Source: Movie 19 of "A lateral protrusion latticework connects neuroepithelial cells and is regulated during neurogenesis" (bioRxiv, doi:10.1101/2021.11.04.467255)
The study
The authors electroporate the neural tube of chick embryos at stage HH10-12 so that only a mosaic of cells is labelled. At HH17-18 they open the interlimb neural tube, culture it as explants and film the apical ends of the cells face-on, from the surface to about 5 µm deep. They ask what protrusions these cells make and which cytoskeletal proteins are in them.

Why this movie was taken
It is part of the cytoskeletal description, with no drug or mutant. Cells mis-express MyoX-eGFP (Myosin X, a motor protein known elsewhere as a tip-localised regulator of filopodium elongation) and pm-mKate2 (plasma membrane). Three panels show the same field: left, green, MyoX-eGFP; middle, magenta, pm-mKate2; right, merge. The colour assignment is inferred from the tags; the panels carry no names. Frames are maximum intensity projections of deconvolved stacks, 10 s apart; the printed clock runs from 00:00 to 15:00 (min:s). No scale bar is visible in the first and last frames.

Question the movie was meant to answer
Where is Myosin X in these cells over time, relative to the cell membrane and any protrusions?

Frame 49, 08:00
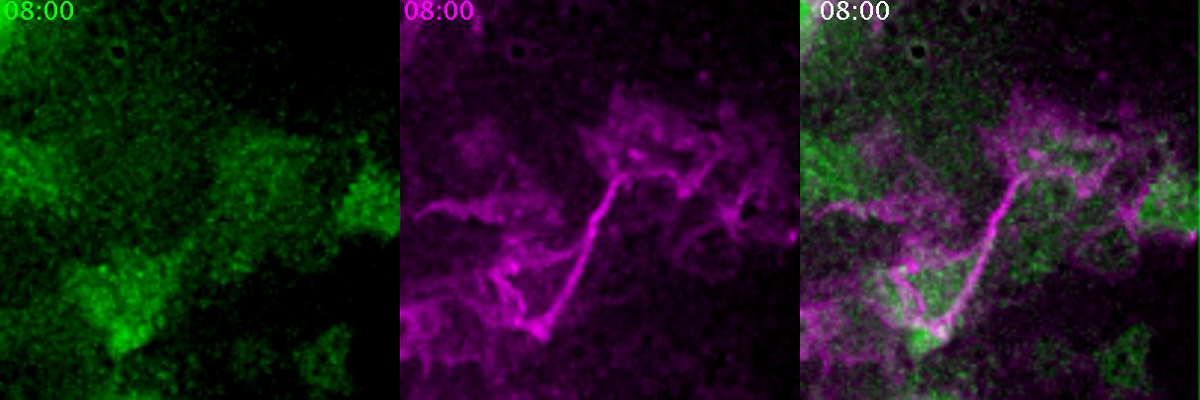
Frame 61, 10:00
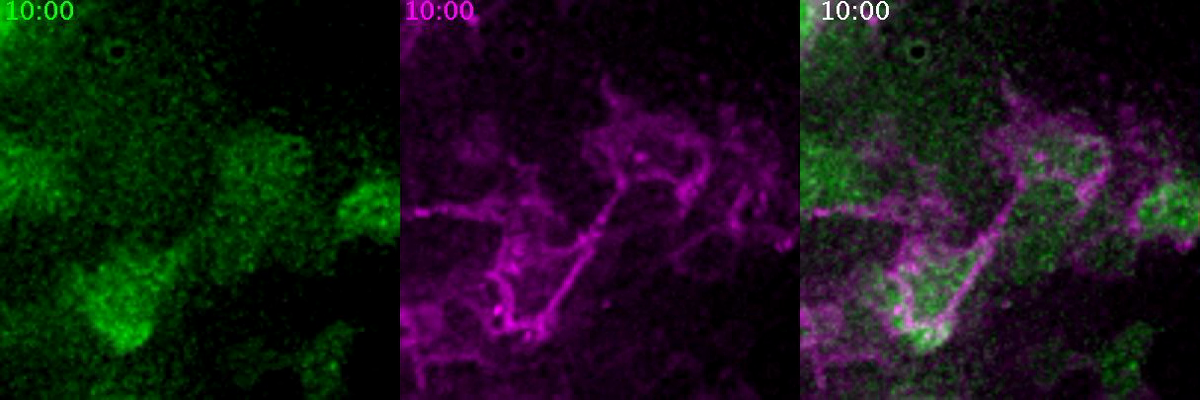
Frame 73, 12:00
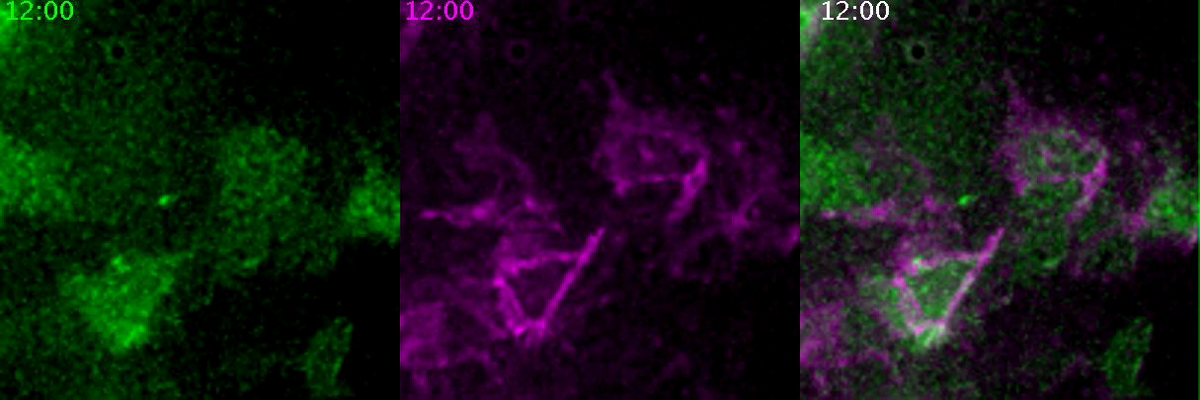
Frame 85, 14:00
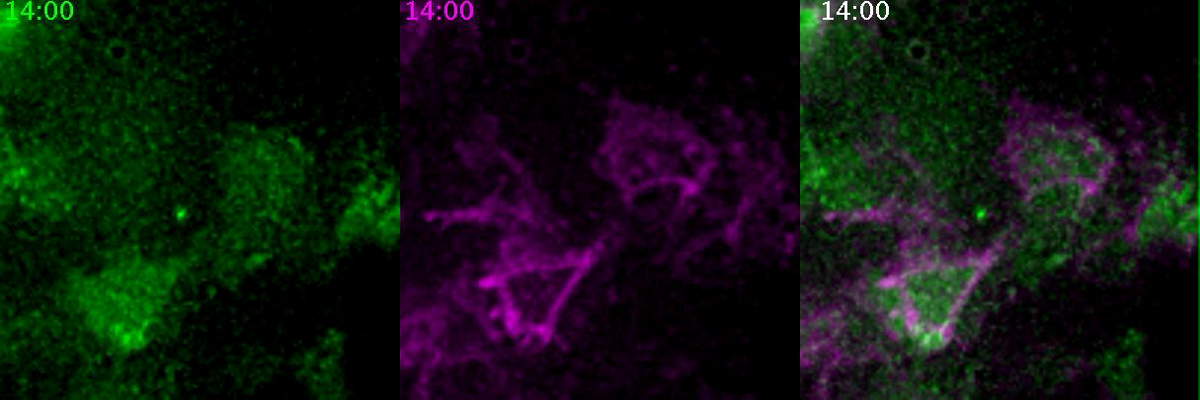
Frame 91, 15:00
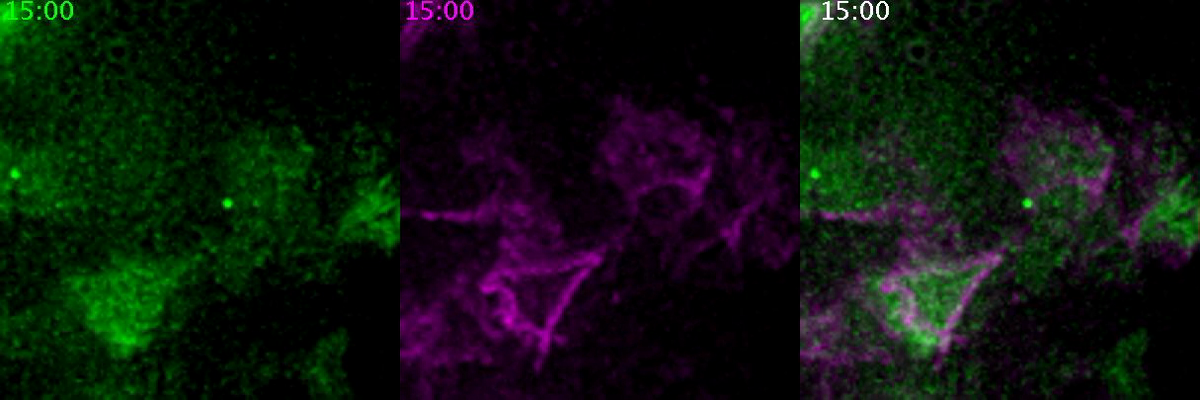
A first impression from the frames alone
One end of a straight membrane strip shortens while the other grows, as if it slid or treadmilled as a unit. Frames: the stump left after the bridge breaks is nearly collinear with the wedge's long side and does not curl or visibly recoil. From about 13:40 the stump shortens while a spike emerges beyond the narrow end on roughly the same line, and it is longer at 15:00. By eye, the loss and gain are of similar size on the sheets. Earlier notes treated these as separate corners. Inference: a stiff actin bundle beneath this side may shift or turn over as one element, so a protrusion may continue a cortical cable. Independent protrusions or a tilt in depth would look similar.

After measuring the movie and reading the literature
One spike retracts, another grows; no sliding shown
On one cell in one film, one spike shrinks while another grows near the opposite end of the same straight side, but the new spike points in a different direction and earlier the same side lengthened at one end alone, so one sliding rod is not shown, although the two events overlap in time and the membrane label cannot settle the mechanism.

First, the limits. This is one event on one side of one cell. The tests that would decide it, actin speckles or a bleached mark, and depth, cannot be run on a membrane label in a projection.

The basic sight is real. The stump at the upper end of a wedge-shaped end-foot withdraws about 18 px between frames 81 and 91, and a spike grows below the narrow corner. The first part of that growth, in frames 84-88, overlaps the withdrawal; the last step, frame 90 to 91, does not.

Several features do not fit one straight rod. Line fits put the spike 15 degrees off the side. The corner and fork shift only about 4 and 2 px. Spurs were already present at this corner. The measured gain is 11 px at one threshold and nil at another, because the spike is faint, so the claim of equal gain and loss is not established.

The correlation evidence is mixed. Over frames 67-91, the frame-to-frame movements of the two ends were significantly correlated in 1 of 10 tracker settings. In frames 78-91 it was 3 of 10, reaching 0.70. That favours linkage, although it depends on the search width and on the steps around frames 83-88. Strip texture also drifts toward the spike in most late windows, weakly.

The best control is the same side earlier. In frames 13-29 its upper end advances about 36 px while the lower end and corner show no matching movement. One control is enough to show that linkage is not obligatory, but not that it never occurs.

In three other movies sampled by eye I saw no clear exchange. In Movie 13 a spike grows from a lower corner while the arm above stays attached. Movie 11 was also measured without correlation, but noisily.

The paper already describes end-feet carrying several protrusions that extend, retract and move sideways. The figure for this experiment, Supplementary Figure 2F, concerns Myosin X and not this event. The nearest paper opened is its published version, PMC8995095; what is left beyond it is one unlinked-or-linked coincidence.

I favour two ordinary protrusions, at about 70%. The movement of the ends is seen; their independence is inferred, and the mechanism is untested.

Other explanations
1. Rigid sliding of a bundle, about 6%. For: late step correlation in 3 of 10 settings; texture drift of +1 to +3 px/frame in 3 of 5 windows starting at frames 77 and later in the direct scan (77-84, 83-90, 84-91 among them), with others at -0.25 to -0.5. Against: peak texture correlations only 0.11-0.22, and windows with no clear end movement also gave up to 1.25 or more; corner and fork move 2-4 px, not 18; 15-degree bend; the early control. Injected shifts of 1.5 and 2.5 px/frame came back at 1.25-3.5, so the test is coarse and slow sliding is not excluded.
2. Treadmilling bundle of steady length, about 6%. Against: strip length is not constant (frames 1-30 SD 12-13 px). Not testable without actin.
3. Linked but separate protrusions, for example a shared pool or tension released when the bridge breaks, about 8%. Fits the overlap in frames 84-88 and the bend; against it, 0 of 3 other movies showed a clear exchange. Untested.
4. Cell shift, tilt or depth change, about 6%. Corners move 2-4 px, too little for all of it; depth untestable.
5. Spike from another labelled cell, about 4%. It looks continuous with the corner in frames 86-91, but there is no z-data.

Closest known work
Nearest opened: PMC8995095 (passages), the published source. Same: chick end-feet whose lateral protrusions extend, retract and move sideways, with sideways movement possibly passive. Differs: no paired-end analysis. Left as new: only one instance of overlapping loss and growth on one side, with linkage undemonstrated.
PMC11789279 (passages opened): mouse spinal cord progenitor protrusions extend and retract, median lifetime 4 min; no end coupling in passages read.
Not opened, openings of abstracts only: PMC8610420, treadmilling stress fibres in Drosophila follicle cells, resembles the proposed mechanism in another structure; PMC7296148 and PMC2910478, lateral filopodium drift.

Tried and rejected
Fixed-corridor kymograph suggested that the lower end drew back while the upper end grew in frames 15-28; component extents and template tracking did not support it. Frame-pair texture lag gave broad peaks. Step correlations: 0.32-0.53 in a check for frames 71-91 and 75-91; up to 0.70 in 3 of 10 settings for 78-91. These go against my reading; they appear with the wider lower-end search, which admits side spurs, and fade when the steps at frames 83-88 are dropped, but those are also the event itself, so they are not dismissed. Early texture drift of -1.25 px/frame (frames 13-24) toward the growing upper end also leans toward partial movement, though the lower corner was fixed. Movie 11 end lengths: level r 0.03 (p 0.81), step r -0.20 (p 0.12), but right-end values jump between 14 and 32 px, so the measurement was not validated. Movies 13 and 16 were judged by eye only.

